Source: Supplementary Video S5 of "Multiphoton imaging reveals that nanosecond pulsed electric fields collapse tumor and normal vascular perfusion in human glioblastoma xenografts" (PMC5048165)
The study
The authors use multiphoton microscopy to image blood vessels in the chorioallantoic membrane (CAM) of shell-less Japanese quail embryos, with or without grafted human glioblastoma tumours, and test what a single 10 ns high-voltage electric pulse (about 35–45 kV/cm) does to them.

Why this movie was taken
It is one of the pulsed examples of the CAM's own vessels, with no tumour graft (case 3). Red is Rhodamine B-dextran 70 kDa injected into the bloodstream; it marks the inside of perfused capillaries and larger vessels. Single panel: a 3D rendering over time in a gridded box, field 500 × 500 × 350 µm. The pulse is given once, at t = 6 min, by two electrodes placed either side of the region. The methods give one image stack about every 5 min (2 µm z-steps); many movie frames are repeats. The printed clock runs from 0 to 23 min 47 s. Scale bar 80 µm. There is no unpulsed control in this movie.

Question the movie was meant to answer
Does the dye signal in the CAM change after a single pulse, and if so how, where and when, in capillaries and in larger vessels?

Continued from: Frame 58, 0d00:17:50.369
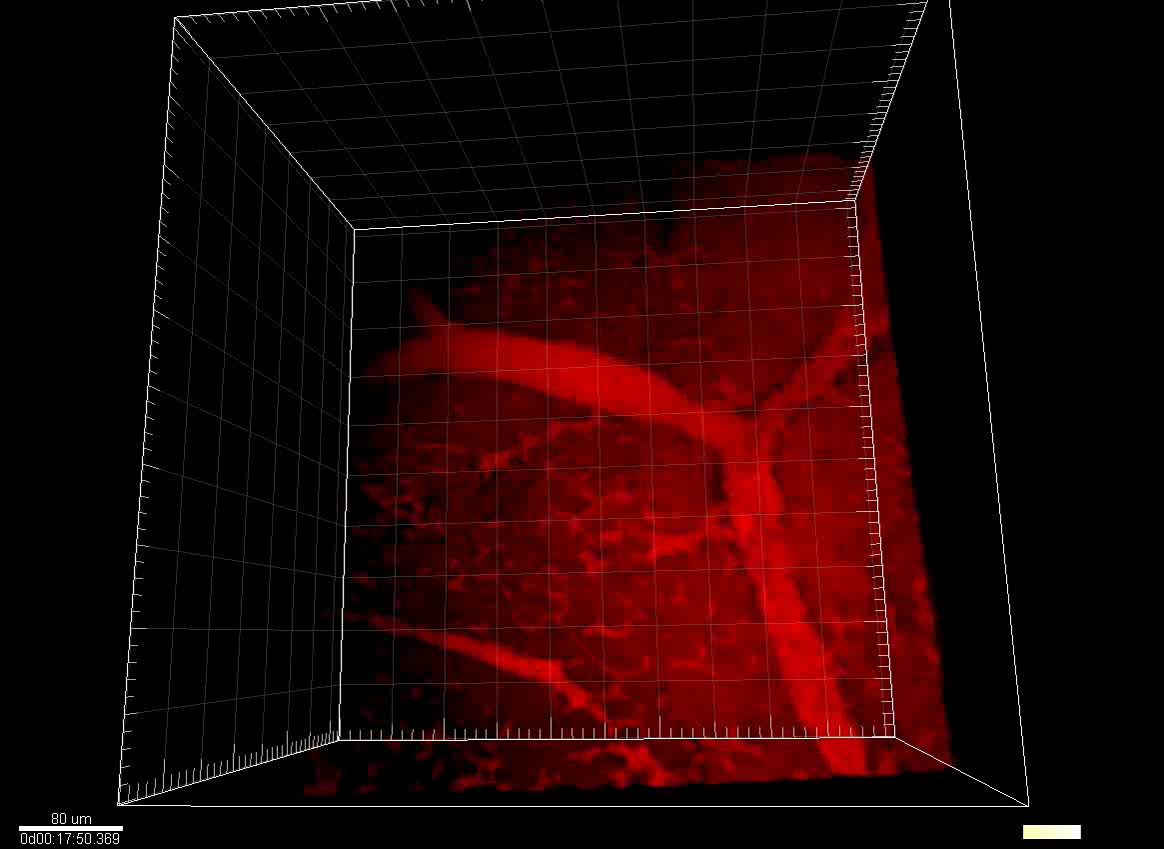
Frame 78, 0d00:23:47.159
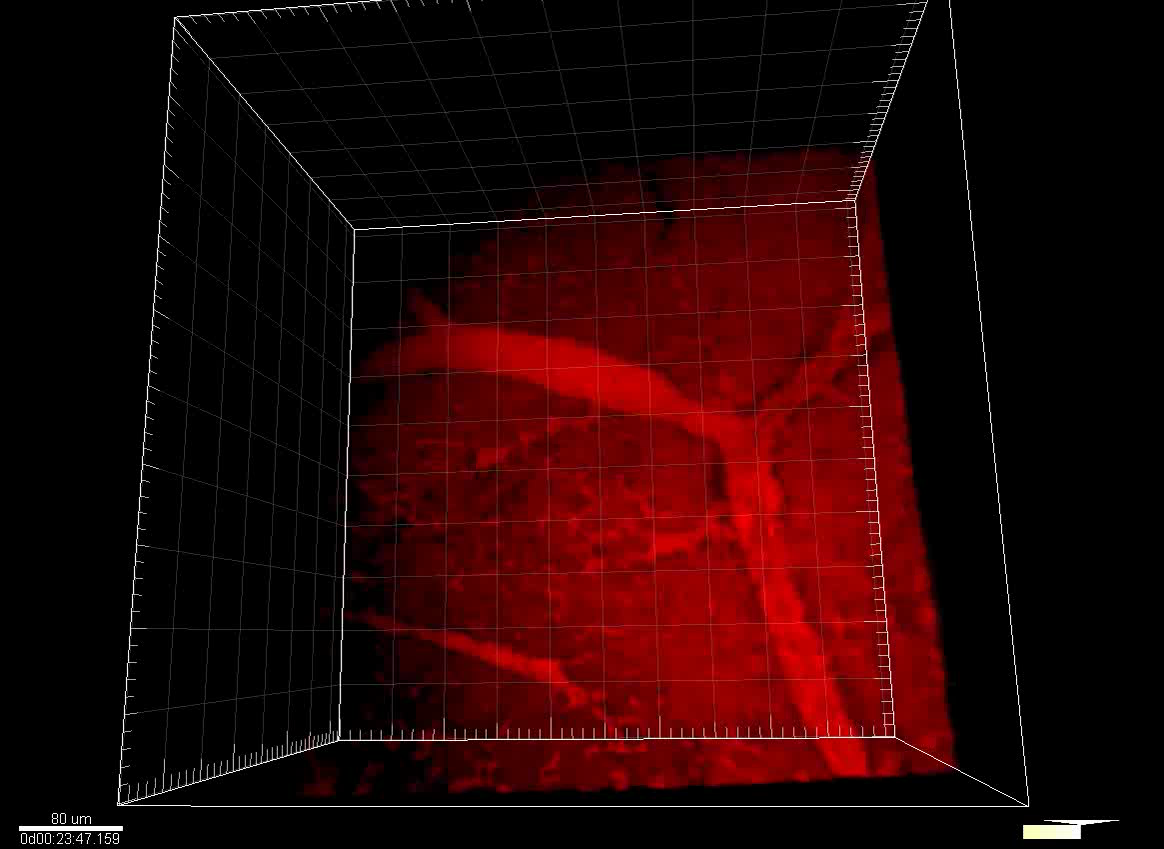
The bed is still leaking about 18 minutes after the pulse, and escaped dextran now forms an almost continuous haze. It has brightened beside the lower trunk and advanced on both sides of the left branch, leaving only the farthest margin dark. Beside the trunk it has gained roughly half as much as in the previous six minutes, so net leakage there may be slowing, perhaps as the plasma-tissue difference shrinks or inflow falls; rendered brightness makes this tentative. Brightening near the trunk as well as outward spread suggests continuing supply, though dextran may also diffuse in from outside the field.

Most remaining capillary segments have faded into the haze. The small separate vessel opposite the trunk keeps its main shaft, but its fine end has largely vanished, probably through reduced filling as well as lost contrast. The trunk and left branch stay filled and near their previous calibre, with no re-widening, but that doesn't prove flow.

Dark margins persist beside the upper trunk and right branch, where dextran enters slowly or not at all. In cultured cells, nanosecond-pulse permeabilisation faded within about 2 min (PMC7247012), so prolonged leakage points more toward opened junctions or endothelial injury. Without an unpulsed control, the pulse remains only the likely cause.

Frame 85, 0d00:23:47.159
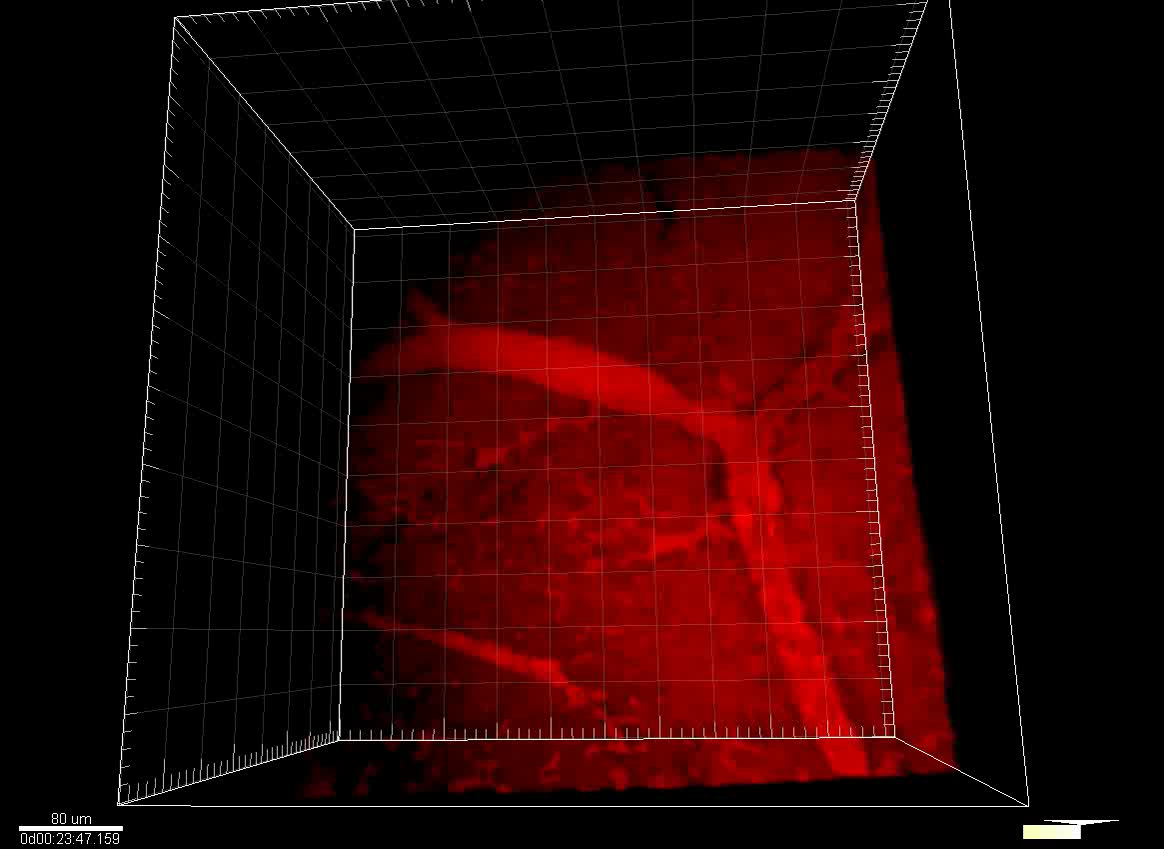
The bed shows no change: the clock still reads 23 min 47 s, so this is the last stack again and adds nothing about the pace of leakage.

The right branch shows how far the plasma–tissue difference has collapsed. Its lumen is now barely brighter than the surrounding haze and is recognisable largely by its dark margins, whereas the left branch still stands out clearly. The right branch has probably lost much of its dye-filled volume through narrowing and reduced inflow, while leaked dextran raised the background. Rendered brightness can't show that concentrations inside and outside have equalised.

The dark margins may be part of the vessel itself. Together with the remaining lumen they cover most of the width that dye filled before the pulse, as a thickened, contracted wall or a rim of packed red cells would. They are discontinuous, strongest on one side of the upper trunk and along parts of the right branch, so slow dextran entry into local tissue would fit as well.

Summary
The CAM exchanges gas by spreading blood through a flat capillary plexus, with intact endothelium largely retaining 70 kDa dextran. At 0 min, plasma fills the trunk, its branches and a dense capillary honeycomb, and most meshes are dark. By 5 min 57 s, around the pulse, the trunk is about a third narrower and the right branch about 40% narrower, capillaries hold less plasma, and a faint haze has appeared beside the trunk. By 11 min 54 s, dextran fills the tissue on both sides of the trunk and beyond the right branch, and the honeycomb has largely vanished on the right-branch side. At 17 min 50 s the haze is brighter and wider. By 23 min 47 s it is almost continuous, though rising more slowly beside the trunk; most remaining capillaries have faded into it, and the right branch is barely distinguishable, while the left branch and trunk stay filled and none has reopened. Smooth-muscle contraction or passive loss of filling could explain the narrowing. Opened junctions or endothelial injury probably explain the prolonged leak, though flow was not visible.

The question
Partly answered. The dye distribution clearly changes. Capillaries thin by 5 min 57 s and many lose a distinct signal by 11 min 54 s, most of the rest later, through lost plasma dye, lost contrast, or both. Extravascular dextran brightens and advances through 11 min 54 s, 17 min 50 s and 23 min 47 s. Among larger vessels, the trunk and right branch narrow early and the left branch largely keeps its calibre. The 0 and 11 min 54 s stacks show this best. Bleaching or clearance cannot explain rising tissue signal. But only one stack is certainly pre-pulse, the next is stamped seconds before the pulse and may include it, the bed shifted, and no unpulsed control exists, so the pulse is the likely but unproven cause.

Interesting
First, two branches of one trunk respond differently: the right narrows strongly, the left little. This could reflect uneven field, orientation to the electrodes, or different wall muscle. The difference is clear, its cause is not. Rotating the electrodes and staining smooth-muscle actin would separate these.

Second, a small vessel beyond the left branch is filled at 0 min and has lost most of its dye by 5 min 57 s; from 17 min 50 s a dark streak lies near its shifted position, surrounded by haze. It may have closed or packed with red cells while dextran filled the tissue around it. My confidence is low to moderate, because the bed moved. Labelling endothelium and red cells would show its fate.

Third, narrowing and capillary thinning are already marked when the haze is faint. Reduced inflow may therefore precede most leakage, rather than result from plasma loss. The study's two other pulsed CAMs without tumours also narrow before most of their haze appears; in case 4 the main vessel keeps its calibre at 6 min 27 s, has about halved by 12 min 53 s, and strong haze comes only later. In mouse skin, leakage after longer pulses is likewise delayed, probably by constriction of feeding vessels (PMC4368817). Confidence is moderate, given sparse stacks. Fast line scans of flow and diameter, with a calcium reporter or vasodilator, would test the order.

